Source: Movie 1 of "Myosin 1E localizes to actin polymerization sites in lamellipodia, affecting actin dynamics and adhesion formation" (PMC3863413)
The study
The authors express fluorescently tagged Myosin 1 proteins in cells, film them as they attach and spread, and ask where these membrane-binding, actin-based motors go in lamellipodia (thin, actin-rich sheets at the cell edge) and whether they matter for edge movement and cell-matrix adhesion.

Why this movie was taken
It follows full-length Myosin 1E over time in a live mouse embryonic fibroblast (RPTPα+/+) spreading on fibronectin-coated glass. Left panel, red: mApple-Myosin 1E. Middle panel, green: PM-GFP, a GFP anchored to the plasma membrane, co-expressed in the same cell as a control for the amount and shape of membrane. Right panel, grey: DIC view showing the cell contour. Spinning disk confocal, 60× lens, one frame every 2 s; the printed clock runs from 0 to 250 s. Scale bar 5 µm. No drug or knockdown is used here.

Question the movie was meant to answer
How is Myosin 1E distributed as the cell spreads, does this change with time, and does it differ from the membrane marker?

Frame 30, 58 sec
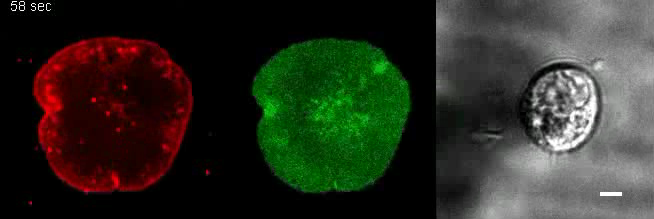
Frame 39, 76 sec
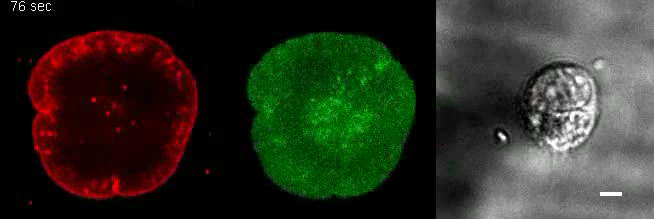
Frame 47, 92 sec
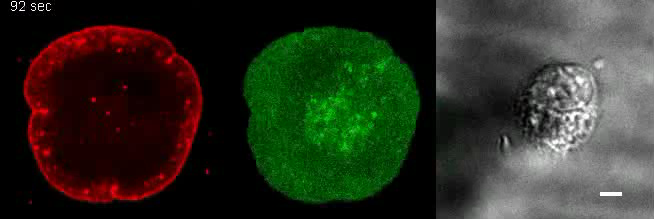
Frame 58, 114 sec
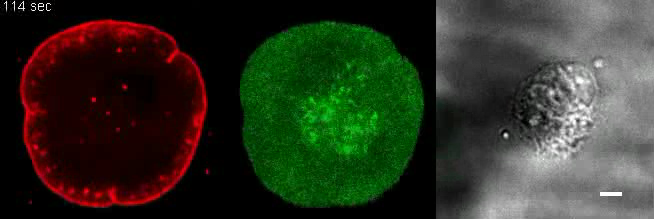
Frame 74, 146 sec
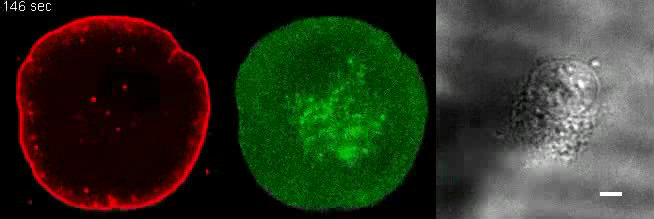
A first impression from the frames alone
Rim and puncta belt behave as two separate Myosin 1E populations. Seen: the rim travels with the membrane, while belt puncta form just behind it, stay nearly in place, fade within about half a minute and are replaced nearer the edge. When the edge stalls (about 146-210 s) the belt is lost while the rim stays bright. Inference: belt puncta need active advance, as young integrin clusters, actin foci or endocytic sites laid down by protrusion would, whereas the rim does not. The opposite dependence on edge motion suggests two binding modes of one protein, perhaps lipid plus actin at the rim and SH3-partner or adhesion-linked binding in the belt.

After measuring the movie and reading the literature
Myosin spots behind cell rim: already described
As a fibroblast spreads, Myosin 1E makes a rim that moves with the edge and short-lived, slow-moving spots just behind it that stop appearing as the edge stops; the paper already describes both and identifies the spots as early adhesion sites rich in actin.

A fibroblast settling on fibronectin pushes out a thin sheet, then stops. In this one cell Myosin 1E does two things. A narrow rim travels with the edge, and spots appear about 2.7 µm behind it, move at a sixth to a third of the edge speed, last about 14-21 s and vanish. The membrane marker lacks them. The first reader saw this correctly.

The belt empties as spreading ends. Births fall from 40 to 2 per 20 s while edge speed drops from 5.3 to 0.2 µm/min; lifetimes do not shorten, and synthetic spots are recovered equally well late. The rim brightens, peaks near 165 s and dims by 14%.

Whether advance causes the births is not shown. The tests for it came out weak: faster sectors did not make more spots, and sectors that stalled earlier did not lose the belt earlier. A constant number of births per covered area appears only with lenient detection. In the paxillin movie births first rise as the edge slows, and the integrin movie keeps making spots after its stall. A general change of spreading phase explains this as well.

The 'opposite' behaviour of the rim is also narrower than claimed. Within time windows rim brightness goes up with local speed. In the other movies the rim dims, in two while the edge still advances and in one after a stall, though those are TIRF views where bleaching and lift-off cannot be separated. Spots behind a rim recur in 4 of 4 movies, but tracking finds them nearly fixed in only 2.

What are the spots? At Myosin 1E spots, lifeact, FHOD1 and, more weakly, β3-integrin are raised; paxillin is not (one movie each). The paper adds CARMIL, Arp3, fibronectin dependence and separation from clathrin. Early adhesion foci fit; endocytic sites do not. That the spots in this cell are the same is inferred. Two binding modes split by SH3 are not supported: constructs without SH3 and without the motor both reach rim and spots, though endogenous protein could carry them.

The source paper states the main point and shows it for this movie in Fig. 1H-K, with stationary streaks in Fig. 2. It does not count births. The nearest outside paper I opened reports that adhesions in spreading cells arise in the lamellipodium (PMC2535565). The observation is real, but largely already reported and ordinary.

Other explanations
1. Two binding modes, lipid/actin at the rim and SH3 or adhesion partner in the belt (first reader). About 10%. For: different motion and time course. Against: Myo1EΔTH3 (no SH3) and motor-less TH1+2+3 both reach rim and spots. The paper warns that endogenous Myosin 1E may carry them in, so not fully excluded.
2. A spreading clock (change to the contractile phase) that stops advance and ends puncta formation separately. About 45%, as likely as direct dependence. For: whole cell slows together; local speed does not predict local births; in Movie 6 births rise from 8 to 18 while speed falls from 8.3 to 3.3 µm/min. Against: births fall with swept area at the lenient cut-off.
3. Limited pool, puncta losing Myosin 1E to the rim. About 15% as a contribution; both coexist from 60 to 140 s; not excluded.
4. Endocytic sites. About 3%; the actin spots precede clathrin.
5. Membrane folds. About 3%; PM-GFP lacks the spots.
6. Bleaching, focus, compression. About 5% for belt loss: total red falls 19% from its peak, fixed specks remain detectable, synthetic puncta are recovered. Bleaching or unbinding may explain the late rim decline.

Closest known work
Nearest, opened: PMC3863413 (source), which has the same two locations, stationary transient spots, their identity, the membrane control and tail mutants. Left as new: only a count of births against edge advance in one cell.
PMC2535565 (opened at passages): in spreading cells new paxillin adhesions always originate in the lamellipodium, with cycles of protrusion and new adhesion; no Myosin 1E.
PMC8009661 (opened at passages): classes of nascent adhesion, some moving forward with the edge; no Myosin 1E.
PMC7177449 (opened at passages): review, Myo1e/f in punctate actin of phagocytic cups.
PMC3206032 (abstract only): actin waves coupled to integrin adhesion.
Choi et al. 2008: the id I tried, PMC2827253, could not be opened; that it ties nascent adhesion assembly to protrusion rate is recalled, not tested.

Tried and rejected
Births or belt against edge speed by sector: mean rho 0.09; belt against speed within time 0.44-0.48 but 0.06-0.26 after removing sector and time means. That same within-time test gives the rim a positive relation too (0.48-0.66; detrended 0.04-0.36), against an 'opposite dependence' on edge motion. Sector stall against belt loss: rho -0.14. Constant births per area in other movies: not reproduced. Rim as insensitive to edge state: rim p90 falls 127 to 76 in Movie 4 and 152 to 91 in Movie 2 while the edge still advances, and 112 to 40 in Movie 6 after its stall (TIRF, bleaching or lift-off not separated). A check distance columns: wrong index, redone. Movie 13: no usable myosin panel.

